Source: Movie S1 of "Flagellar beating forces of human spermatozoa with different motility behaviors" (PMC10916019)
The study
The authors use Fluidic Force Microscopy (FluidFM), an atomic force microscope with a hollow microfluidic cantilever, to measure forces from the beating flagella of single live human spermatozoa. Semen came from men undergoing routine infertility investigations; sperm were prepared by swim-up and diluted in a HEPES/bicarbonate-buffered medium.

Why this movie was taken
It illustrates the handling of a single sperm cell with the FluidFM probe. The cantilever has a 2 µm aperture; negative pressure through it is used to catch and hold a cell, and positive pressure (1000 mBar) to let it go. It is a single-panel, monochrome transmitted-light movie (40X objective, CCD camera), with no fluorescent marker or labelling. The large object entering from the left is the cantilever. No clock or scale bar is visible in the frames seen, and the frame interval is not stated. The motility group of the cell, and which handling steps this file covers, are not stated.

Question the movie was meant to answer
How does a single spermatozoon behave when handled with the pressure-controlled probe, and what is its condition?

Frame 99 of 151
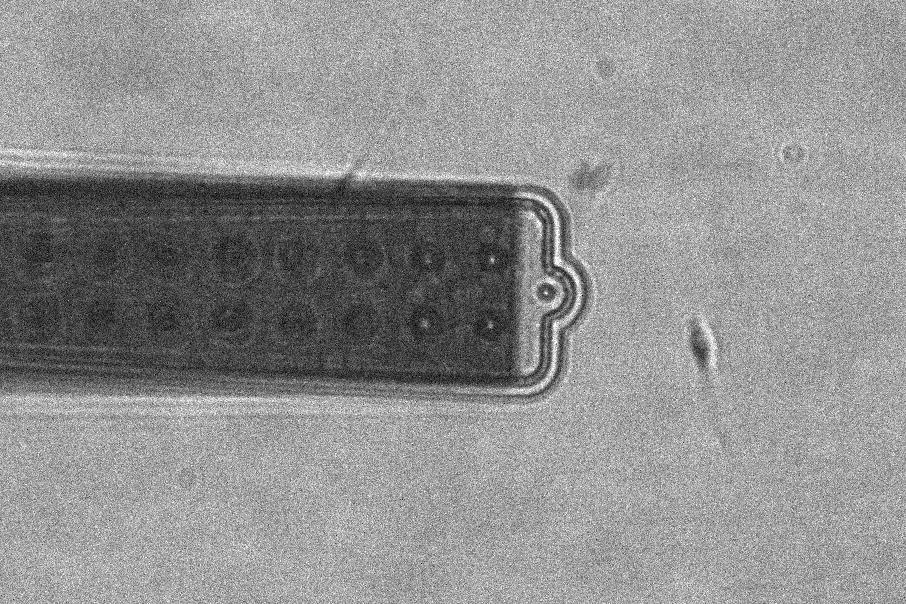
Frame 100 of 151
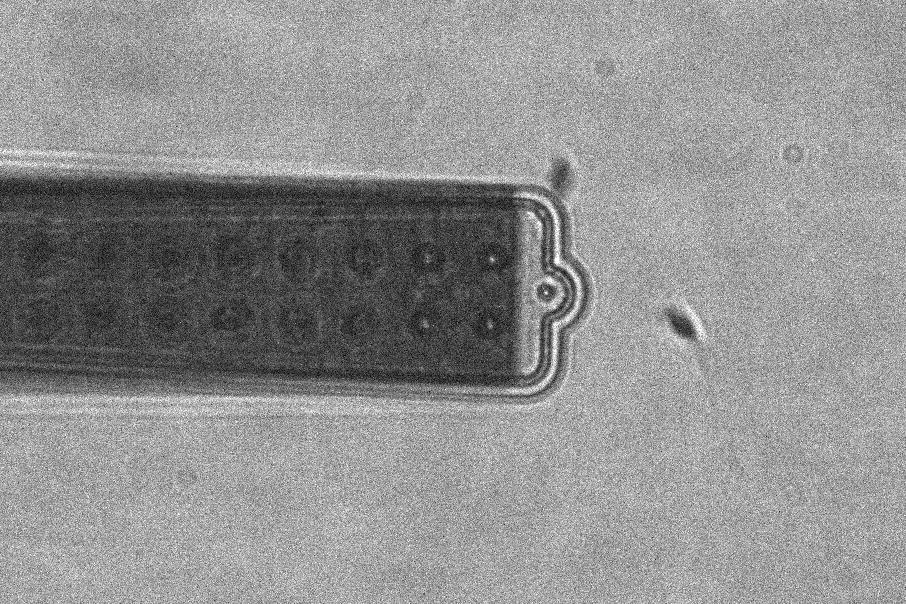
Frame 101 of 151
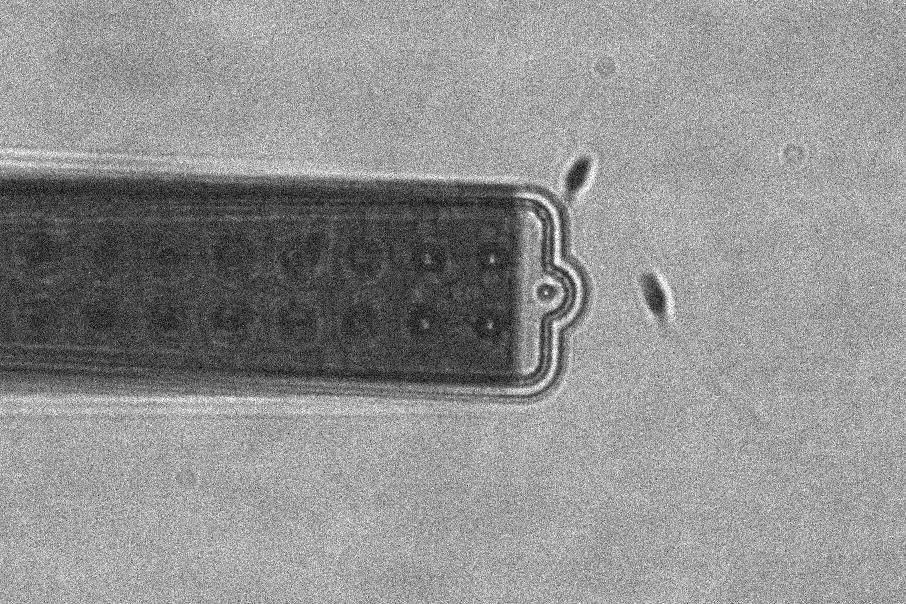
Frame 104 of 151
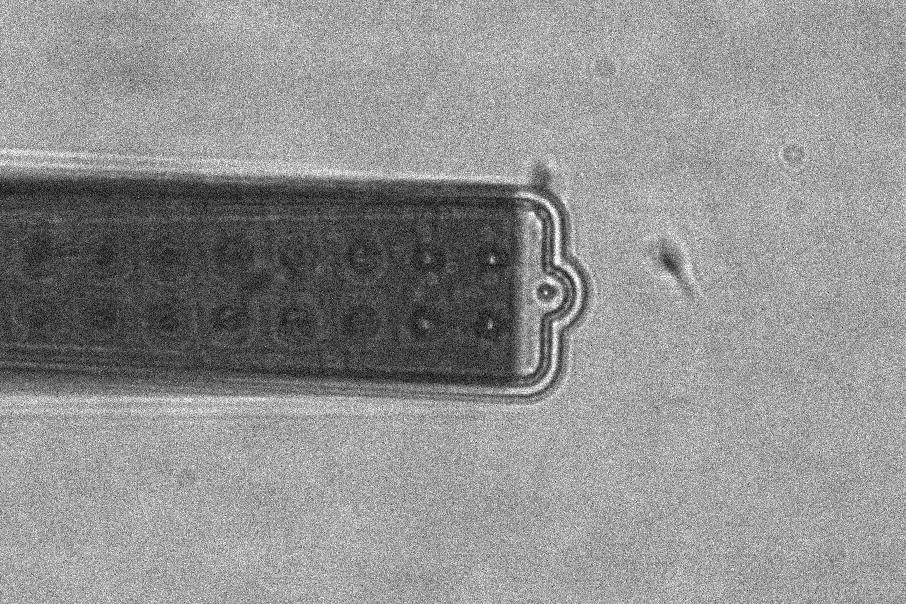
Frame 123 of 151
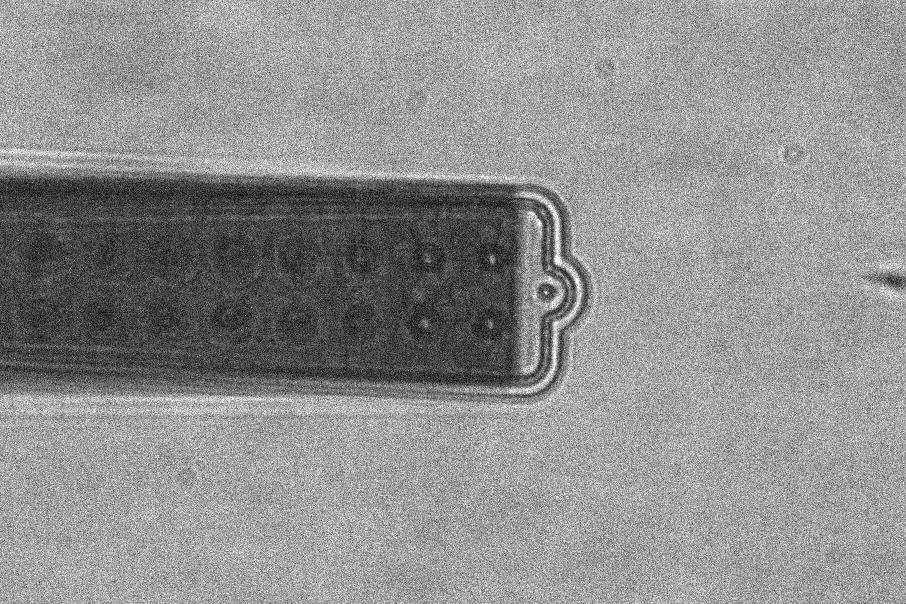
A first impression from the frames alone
The apparent swim-away may be the gripped tail still paying out of the probe. Seen: at frame 121 the head lies only about 7 head lengths from the aperture, with its flagellum trailing straight back toward it. By about frame 123 the head is leaving the field, roughly 10 head lengths out. Established: a human flagellum is about 50 µm, or roughly 10 lengths of a 5 µm head. Inference: while tethered, the head sat only three to four head lengths from the grip and no distal tail was ever seen outside. More than half the flagellum may therefore have been inside the probe or hidden by it. If so, the tail had barely cleared the aperture when the cell left view, and the steady pace could be a pressure-driven tail being pushed out. The movie would then contain almost no unassisted swimming, which weakens my summary's leaning toward recovered motility. The changed flagellar slant at the field edge is the main evidence against this.

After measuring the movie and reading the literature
Released sperm: swimming likely, but barely filmed free
One sperm let go by a suction probe leaves at nearly the pace of the one untouched sperm in the same clip, so it is probably swimming rather than having its tail pushed out, but the film cannot show when the tail tip comes free and ends after about one sperm length.

Four things the claim needs could not be tested: where the tail tip is, when pressure came on, how an immotile cell would leave, and the frame interval. There is one release of one cell, in one movie.

The reader's geometry holds. Before release the head sits 134 px from the aperture, 21 µm using the pillar spacing as a ruler. The cell breaks away at frame 119/120, is 40 µm out at frame 121 and about 54 µm out when its head meets the edge at 123 (the last is inferred from a clipped head). A human sperm is about 55 µm long (established), so the film ends about when a straight, fully inserted tail would have just come free. The caution that little certainly untethered swimming is shown is fair.

That pressure pushed the tail out is less likely than swimming. After a first step of 77 px, the head moves 48 and 45 px and its rear edge 46 px three times, without slowing. The only untouched sperm in the same clip moves 37-45 px per frame. By inference, flow through a 2 µm hole at 1000 mBar should clear a loose tail much faster, and pushing should buckle it.

Evidence against my reading: the released cell slightly exceeds that bystander and clearly exceeds the three free sperm of frames 1-109, at 26-36 px per frame, unless the frame interval changed. At 121 the tail does aim at the aperture (y 266-300 against 292). It misses it clearly only at 124 (y 169-219), when the head has already passed one sperm length. The apparent miss at 122 did not survive a stricter test. A cell pulling out its own tail fits all of this and is not excluded.

That no distal tail was seen carries no weight: tracing fails on a free sperm at similar distances (32-124 px against 38-84 px).

Frames 109 and 110 are not continuous: the probe rim jumps 0.20 px, the held head 111 px, and two other sperm vanish. Frames 1-109 are therefore not a continuous lead-in, and identity of the cell across the gap is unproven.

The paper reports release and motility and cites this movie; Figs 2c and 5a show release and tail trapping; Figs 3, 4, 6 and 7 and the supplement add no release data. PMC3926395 found no speed difference before and after optical trapping, the control missing here. Verdict: probably an ordinary swim-away, too briefly filmed to prove it.

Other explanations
1) Pressure pays the tail out (the reader's reading): about 0.10. For: 21 µm held distance, head leaves at about one sperm length, tail aimed at the aperture at 121, faster than 3 of 4 free sperm. Against: near-bystander pace, no slowing, expected fast ejection and buckling (inference).
2) The beating cell pulls its own tail out: about 0.17. For: fits pace, direction and straight tail. Against: nothing measured.
3) Whole cell carried by the jet: about 0.08. For: 77 px first step, above-bystander pace. Against: no slowing with distance. A short kick followed by swimming is included in the main explanation.
Separate question, not a rival: the unseen tail may have been out of focus rather than inside the channel. Not resolvable.

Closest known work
Nearest: PMC10916019 (source, opened): same movie, reports tail trapping, release and motility. Left over: the distances, the caveat that only about one sperm length is filmed, and the splice; these are limits of the record, not new biology.
PMC3926395 (opened by search terms): optically trapped human sperm, no significant difference between pre- and post-trap swimming speed. It has the before/after control missing here; different trap, no tail in a channel.
PMC7014799 (opened by search terms): Chlamydomonas held by micropipette suction with both flagella free; beat signal vanishes on release. Different cell and grip.
PMC6635487 (opened by search terms): used only for pillar spacing.
Ten searches were not needed; the seven made returned no paper on tail payout from a suction probe. The authors' mouse-sperm paper (ref. 27) was not found.

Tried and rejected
Tail-tip tracing: it also fails on free sperm, so it cannot decide. Tail-line fits: those for 123 and 124 in a check were unreliable (124 gave 0.1 degrees); a ridge fit with an empty-frame null replaced them, kept 121 and 124, and downgraded 122, which my first draft had used as evidence. Wrong aperture centre (548,340); corrected in a check. Rim movement as a pressure marker: no jump at 119/120 comparable to that at 110. Out-of-focus specks as flow tracers: no consistent shift, and they may be stuck. Duplicate frames: none. Fig. 2 scale bar looks inconsistent with pillar spacing; not used.

